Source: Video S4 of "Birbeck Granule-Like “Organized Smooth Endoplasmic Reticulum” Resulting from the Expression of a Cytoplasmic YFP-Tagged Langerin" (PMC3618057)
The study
Langerin is a transmembrane lectin needed to form Birbeck granules, the characteristic organelles of Langerhans cells. The authors express Langerin carrying a YFP tag at either its luminal or its cytoplasmic end in M10 human melanoma cells. They ask how the tag's position and its ability to dimerize affect Langerin's traffic and the membranes that contain it.

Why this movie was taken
It is one of a set of live recordings, one per construct, acquired during photobleaching (FRAP) experiments. The M10 cells stably express mYFP-Lang: Langerin with a cytoplasmic, N-terminal YFP carrying A206K, a substitution that makes YFP monomeric. Single greyscale panel; bright signal is mYFP-Lang. Spinning disk microscope, 100x objective. In these experiments images were taken about every 1.6 s, and a selected region was laser-bleached after the first 5 to 12 images; the bleached region is not marked in the frames shown. Whether frames are single planes or projections is not stated for this file. No clock or scale bar is visible.

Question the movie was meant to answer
How is the mYFP-Lang signal distributed, do the fluorescent structures move, and how does the signal change over time, including after bleaching?

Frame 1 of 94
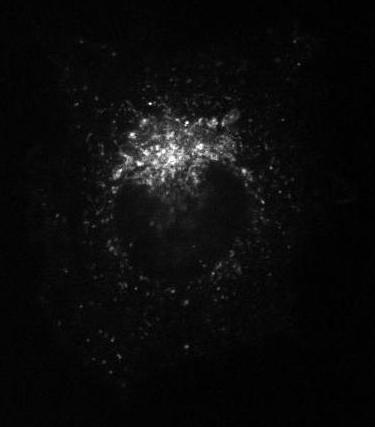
This melanoma cell makes Langerin, a type II membrane lectin with a short cytoplasmic N-terminus and a luminal sugar-binding head that assembles into trimers. In Langerhans cells, Langerin is known to cycle between the plasma membrane and Rab11-positive recycling endosomes, and contacts between its luminal heads help zip membranes into Birbeck granules. Here the YFP faces the cytosol and its A206K change weakens pairing between tags, so they should do little to crosslink Langerin or tether neighbouring membranes. Bleaching will test whether unbleached mYFP-Lang can refill a region, either by diffusing through continuous membrane or by arriving on moving carriers.

At this moment, presumably before the bleach, the cell holds most of its mYFP-Lang in a dense cluster of spots and short, tubule-like elements beside the nucleus, which stays dark and appears indented where the cluster sits. That arrangement fits a pericentriolar recycling compartment, although Golgi could contribute and no second marker separates them. A ring-like profile at the cluster's edge may be a larger vacuole or a looped tubule. Scattered dim spots around the nucleus and toward the periphery are probably endosomes or transport carriers. The cell shows no distinct surface outline, so plasma membrane Langerin appears sparse in this view. One frame cannot show which structures move.

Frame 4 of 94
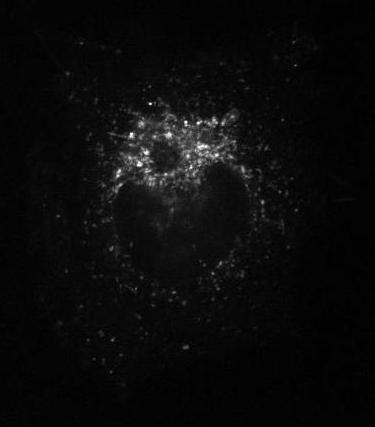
The laser has now bleached YFP in a round patch at the heart of the juxtanuclear cluster. The patch is bright in one image and almost dark in the next, too abrupt and too round for membranes moving aside or a vacuole swelling. The Langerin and its membranes are presumably still there, only unseen. Membranes just outside keep their signal and the patch has a fairly crisp edge, so mYFP-Lang did not mix freely across the whole cluster during the bleach. This suggests many separate, or poorly connected, compartments, though later refilling is the real test.

Before the bleach, the fine spots and short tubules rearranged from image to image, while several larger bright spots and the ring-like profile at the cluster's edge hardly moved. One such bright endosome-like spot gained a thin, straight tubule pointing away from the cluster, visible just before and after the bleach. It was probably drawn out along a microtubule, though it could have drifted into focus.

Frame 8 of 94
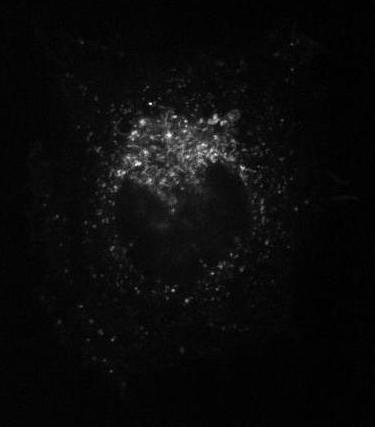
The cell is moving unbleached mYFP-Lang back into the bleached patch, but the refilling has only begun. One frame after the bleach, dim specks already lie inside it, and by now its outline is barely traceable against its surroundings. Before the bleach this was the brightest part of the store, however, and its signal, allowing for dimming elsewhere, has risen only from about 17% to under 40% of its former level. The rise is similar from the rim to the centre and on all sides, as expected if many mobile carriers deliver label throughout the patch while bleached ones leave, and not if label crept slowly inward from the edge. The returning signal forms fine spots and short tubules that rearrange between images, while several larger bright endosome-like spots beside the patch stay put. Fast diffusion through connected tubules could contribute, so the crisp edge seen earlier is weaker evidence for poorly connected compartments. Some of the quickest rise may be YFP leaving a reversible dark state, a known complication with fluorescent proteins (PMC4169462). Exact timing is uncertain, because the movie may skip images.

The straight tubule shortens toward its parent spot and is then lost, and the spot changes shape, by retraction, detachment or leaving focus. Nearby, a thin ring now appears, perhaps a vacuole or a curved tubule.

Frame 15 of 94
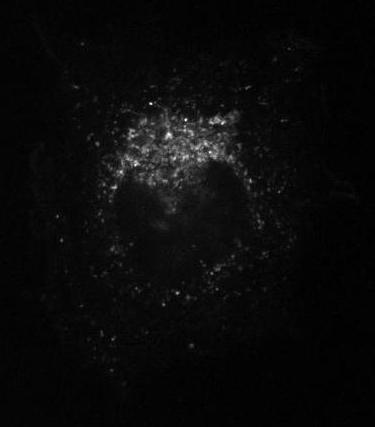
The cell has refilled the bleached patch with mYFP-Lang to about the level of the surrounding cluster, so its outline can no longer be picked out, but it has not restored the bright core that stood there. That core was more than twice as bright as the rest of the store, and allowing for dimming elsewhere only about half of its signal is back. Fine spots and short tubules fill the site, and their pattern differs in every image while the cluster keeps its place against the nuclear indentation, so the compartment seems to hold its position while its membranes turn over within it. The first rise was fast and the present one is slower, probably because the nearest carriers exchanged first. Exchange by carriers still fits best, but fusion and diffusion along tubules could also spread the label.

Several larger endosome-like spots at the cluster's margins have dimmed, while a bright one inside it persists. A thin tubule now runs outward from that spot, clearest in the last few images, probably pulled along a microtubule. The thin ring noted earlier is gone, but the vacuole-like profile at the opposite edge remains, fainter. Membranes far from the bleach have dimmed by more than a tenth, so imaging bleaching, mixing with bleached Langerin or a focus shift could contribute; the dimming alone does not show that Langerin left.

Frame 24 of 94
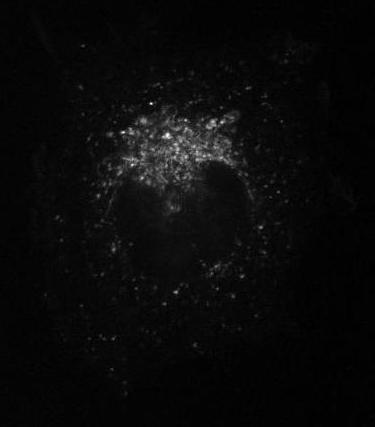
The cell goes on slowly rebuilding the bleached part of its juxtanuclear store. The site of the patch has no edge left, yet it holds only about 60% of its former mYFP-Lang signal once dimming elsewhere is allowed for, and the brightest part of the store lies off to one side of its old focus. The fine spots and short tubules form a new pattern in each image, so the turnover continues while label accumulates. Two populations still coexist: a few bright endosome-like spots, including one isolated beyond the cluster, hold nearly the same positions, probably because they are tethered or too large to move readily, while fine elements change between images.

The tubule extending from the bright internal spot is gone, though the spot remains, and a short curved tubule beside the vacuole-like profile lasts only one image. That profile is now clearer again, weakening the idea that its earlier fading meant loss of Langerin; focus probably contributed. Thin, nearly continuous lines now border both sides of the nucleus. They could be tubules, aligned carriers or nuclear envelope/ER coming into focus, and the image's fine ripples make small loops unreliable.

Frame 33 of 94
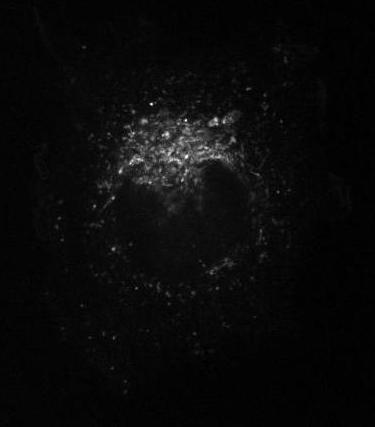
The cell is carrying mYFP-Lang in more visibly elongated membranes, both within the juxtanuclear cluster and around the nucleus, while the bleached region keeps regaining signal. That region is now at about 70% of its former level, allowing for dimming elsewhere, and the rise is most advanced at its middle, where the bright core used to lie. Delivery to a fixed focus fits this better than inward spread from the rim. The cluster stays in place, but its fine texture becomes more streaky, with short tubules prominent along the nuclear indentation. Beside the nucleus, one thin tubule with a bright end appears and is gone in the next image shown, then another, straighter one with a bright tip lies nearby at a different angle. Such shapes fit recycling carriers pulled along microtubules, although one image cannot give the direction of travel.

The earlier line on that side of the nucleus disappeared almost at once, so it was probably tubules or aligned carriers, not stable nuclear envelope.

The isolated spot beyond the cluster and the vacuole-like profile remain in place, while the bright spot inside the cluster has dimmed. The small patch in the nuclear indentation also blurs, so a focus shift could explain some of the dimming and newly visible tubules.

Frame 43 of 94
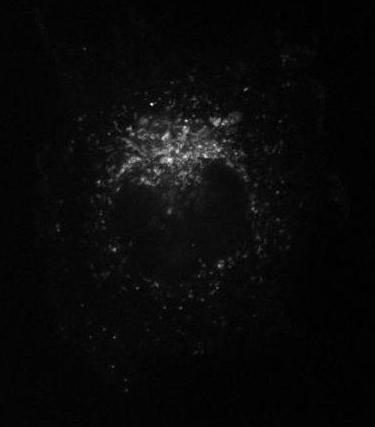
The cell is still refilling its bleached core and remodelling its Langerin membranes around a compartment that stays put. The former patch now holds about 80% of its pre-bleach signal, allowing for dimming elsewhere, and its middle has again become the brightest part of the store, while the cluster around it has dimmed at about the same rate as distant membranes. The store is thus regaining its original gradient, probably because carriers keep converging there.

Some tubules prove longer-lived than others. On the far side of the nucleus from the cluster, an elongated, tubule-like group keeps its place through several images, then shortens and gives way to a compact bright spot with smaller spots beside it. It may have retracted, broken up or tilted out of focus; no single scission is resolved. In contrast, the straight, bright-tipped tubule beside the nucleus lasts only about two images. At one flank of the cluster, short tubules now fan outward, as expected if membranes are pulled along microtubules radiating from a centrosome nearby, though no microtubule marker confirms it. A small spot also becomes distinct within the nuclear indentation and stays for several images, having arrived or come into focus there. The isolated spot and vacuole-like profile remain in place.

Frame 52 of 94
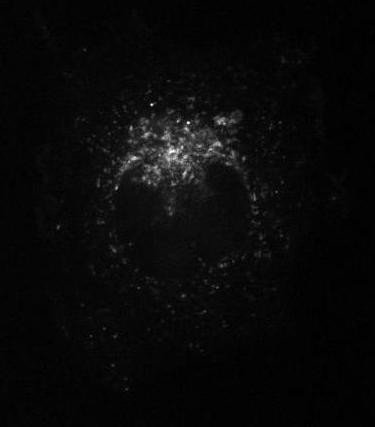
The cell has now rebuilt the bright core of its Langerin store where the laser had erased it. The region is back to more than 90% of its former signal, allowing for dimming elsewhere, and its brightest point lies where it did before the bleach, so this is the recovery nearing completion and not a new gathering of membranes. A fixed organizer such as the centrosome, on which carriers converge, would keep the focus in place, though no marker shows one.

Short-lived tubules meanwhile run mainly along the nuclear border. Those that fanned from the cluster's flank are soon lost, while an elongated element on the nuclear shoulder below them persists and looks longer and smoother before shortening again. Across the indentation, curved tubules follow the opposite shoulder and change from image to image. Farther along that side, a thin line briefly leads to a bright end, then only separate spots remain; the tubule may have broken up, retracted or left focus. Tracks curving around the nucleus would explain these shapes, probably microtubules. On the far side of the nucleus, the compact bright spot gives way to a row of small spots, so it was not a lasting product.

The isolated spot, vacuole-like profile and spot in the indentation hold their places, so local remodelling continues without the whole compartment moving.

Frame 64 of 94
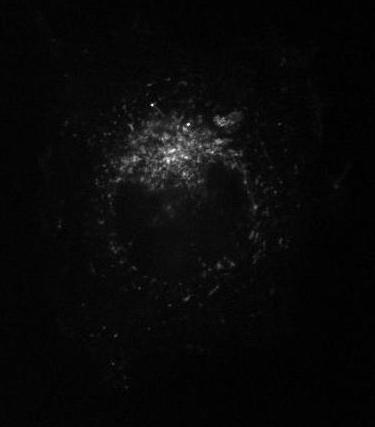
The cell has restored its juxtanuclear Langerin core to about its former prominence, and the membranes around it become finer and more streaked, many pointing roughly outward from it. Allowing for dimming elsewhere, the once-bleached region is at about its pre-bleach level, so little mYFP-Lang there can be held immobile. The streaks strengthen the idea of tubules and carriers on microtubules converging near a centrosome, still without a marker. The long element on the nuclear shoulder breaks into fine elements, and a brief loop or bend of tubules on the opposite shoulder is soon lost, so neither was a lasting structure. The membrane in the nuclear indentation fades and blurs, perhaps through a small focus change, which could also soften the cluster.

Two bright endosome-like spots stay sharp and nearly still. The isolated one has kept almost all its brightness while other membranes have lost a third or more, so it may hold unusually dense label or be an autofluorescent granule instead of an exchanging endosome. It now has a faint thin line toward the cluster, possibly a tubule pulled from it or a carrier passing by. Farther out, short curved elements appear in an arc, probably peripheral carriers.

The vacuole-like profile stays put but looks like a granular cluster joined to a dimmer lobe, so a single vacuole is less certain.

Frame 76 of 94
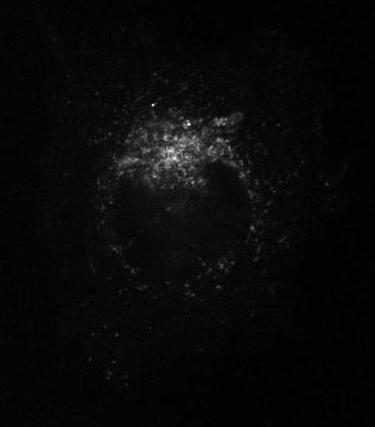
The cell keeps its Langerin store centred on the rebuilt core, which stays at its pre-bleach prominence, while small membranes regroup at its margins. On the nuclear shoulder beside the deepest indentation, loose streaks draw together into a granular patch that persists through the later images, now loosely looped. Carriers may be collecting there, or a folded tubule network may have come into focus. The opposite flank holds short streaks running outward along the nuclear border. Farther around the nucleus, a nearly continuous line forms briefly and then resolves into separate spots, again favouring carriers or tubules over nuclear envelope.

The isolated spot stays put, and a thin line lies between it and the cluster through most of the later images, wavering in angle and strength. That persistence makes a passing carrier unlikely and a tubule, or a track used again and again, more likely, though the line does not always reach the spot. The other bright spot now has a close neighbour, but no fission is resolved.

The vacuole-like profile has become a row of spots beside a smooth, dim, rounded lobe with a faint rim, so a vacuole with endosomes clustered against it is plausible.

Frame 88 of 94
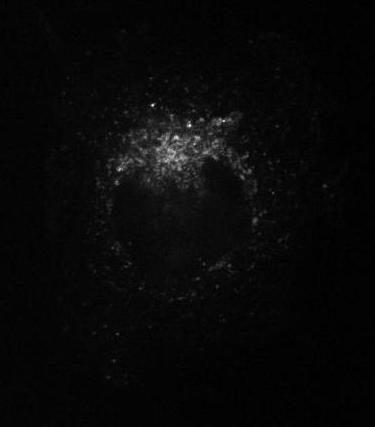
The cell goes on reshaping its small Langerin membranes around a store that stays in place. The granular patch on the nuclear shoulder soon opens into a thin arch, then a chain of spots curving along the nuclear border, so it was a passing gathering of carriers or tubules, although a tilt in focus could contribute. On the opposite flank, streaks are replaced by a short row of brighter spots at the nuclear edge, perhaps carriers following a shared microtubule.

Not everything turns over this quickly. A bright endosome-like spot becomes distinct within the upper core and holds its position for several images before dimming. A sharp spot likewise appears and stays against the rounded lobe, which fits an endosome docked on a vacuole. The close neighbour of the other bright spot stays beside it through most of these images, the pair shifting and changing shape, and has nearly merged with it by the end, by fusion, overlap or limited resolution. The line beneath the isolated spot fades within the first few images.

The core now looks dimmer and more even, and the faint spot over the nucleus has faded. The core dims about as much as the cluster around it, so imaging bleaching or slight defocus explains this without loss of Langerin.

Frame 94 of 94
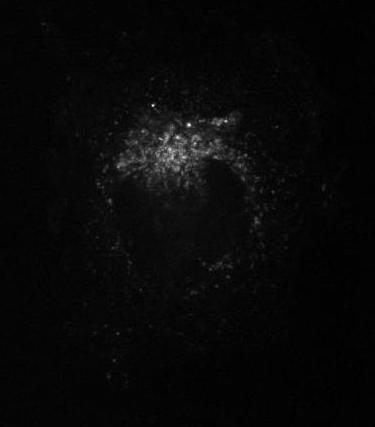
The cell ends the recording with its juxtanuclear Langerin store fixed in place, its once-bleached core fully refilled and small membranes still remodelling within and around it. Short streaks along the core's nuclear edge point outward over the indentation, most clearly just before the end, again fitting tubules on microtubules converging near a centrosome. On the nuclear shoulder, a bright spot holds for several images, then fades into streaks. On the far side of the nucleus, a tubule-like line lengthens, then resolves into spots, by break-up, retraction or focus change.

The isolated spot bears a faint thin line toward the cluster in the last image. One faint image is weak evidence, but with the earlier, longer-lived line it fits repeated tubule extension or a reused track. The spot itself has barely dimmed or moved all along, unlike the other membranes, so it may not be an ordinary Langerin endosome. The endosome against the rounded lobe stays put, with a row of spots now reaching toward its bright neighbour.

The core shows no clear further dimming. Relative to the rest of the cell it is as bright as before the bleach, and its focus is in the same place, so nearly all mYFP-Lang there is exchangeable, probably through mobile carriers and tubules; a small immobile fraction would be lost in the correction for imaging bleaching.

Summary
The melanoma cell keeps about half of its visible mYFP-Lang in a juxtanuclear store of spots and short tubules, probably a pericentriolar recycling compartment, with scattered endosomes or carriers farther out. Little Langerin is evident at the cell surface.

By frame 4 the laser has cut the signal in a round patch at the store's bright core to about 17%. Recovery has a fast start and a slow finish. Allowing for dimming elsewhere, the patch reaches just under 40% by frame 8 and about half by frame 15, when it matches its surroundings and its outline is lost. It passes 90% near frame 52 and is about fully restored by frame 64, with its focus in the same place as before. At a nominal 1.6 s per frame, these are about 6, 18, 77 and 96 s after the bleach. However, bleaching falls earlier than the stated 5 to 12 images, so frames may have been trimmed or skipped and the times are approximate.

Throughout, the store stays put while its small membranes rearrange in every image, with tubules fanning outward around frame 43. Carriers and tubules on microtubules probably exchange Langerin and concentrate it at the core, though no marker shows the tracks.

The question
The movie largely answers the question. The distribution is clear: a dense juxtanuclear store plus scattered spots (frame 1). So is movement: the pattern of small membranes is much altered within a few images, while a few bright spots stay nearly still. In the companion recording of YFP-Lang, whose tag can dimerize, small spots hardly change over 40 images and a bleached body regains less than a fifth of its signal. That contrast fits tag dimerization holding membranes together, though it compares single cells.

The bleached core recovers essentially completely relative to the rest of the cell, so most mYFP-Lang there is exchangeable. Cluster and distant membranes dim together by 40% or more over the movie, mostly after the bleach, so imaging bleaching is the main cause. The movie cannot separate carrier delivery from diffusion along tubules. Similar early refilling at the patch's rim and centre, then faster recovery at its middle, favours carriers. Reversible YFP darkening could add to the first frames.

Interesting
1. The isolated bright spot beyond the store barely moves and keeps about nine-tenths of its brightness while other membranes lose 40% or more. It could be a tethered, densely labelled endosome or an autofluorescent granule; its near-ceiling brightness could hide some loss. A thin line lies between it and the store from about frame 68 to 78, and faintly at 64 and 94, perhaps a tubule. Confidence is high in its stillness, low in its identity. Imaging unlabelled cells and a second channel would test it.

2. A rounded, vacuole-like profile persists at the store's edge, later a dim lobe with spots beside it (frames 1, 64, 94). It could be a vacuole with endosomes docked on it, or a folded membrane cluster. Confidence in its persistence is high, in its identity low. Z-stacks with Rab5, Rab11 and LAMP1 markers, or correlative electron microscopy, would distinguish these.

3. The core returns to the same focus and the same prominence over the store after being erased. This implies that the store's gradient is actively maintained, perhaps by carriers converging on the centrosome, or by tethered membranes exchanging their Langerin. Confidence in the rebuilding is high, in the mechanism low. Repeating the bleach with a centrosome marker, with and without nocodazole, would test it.

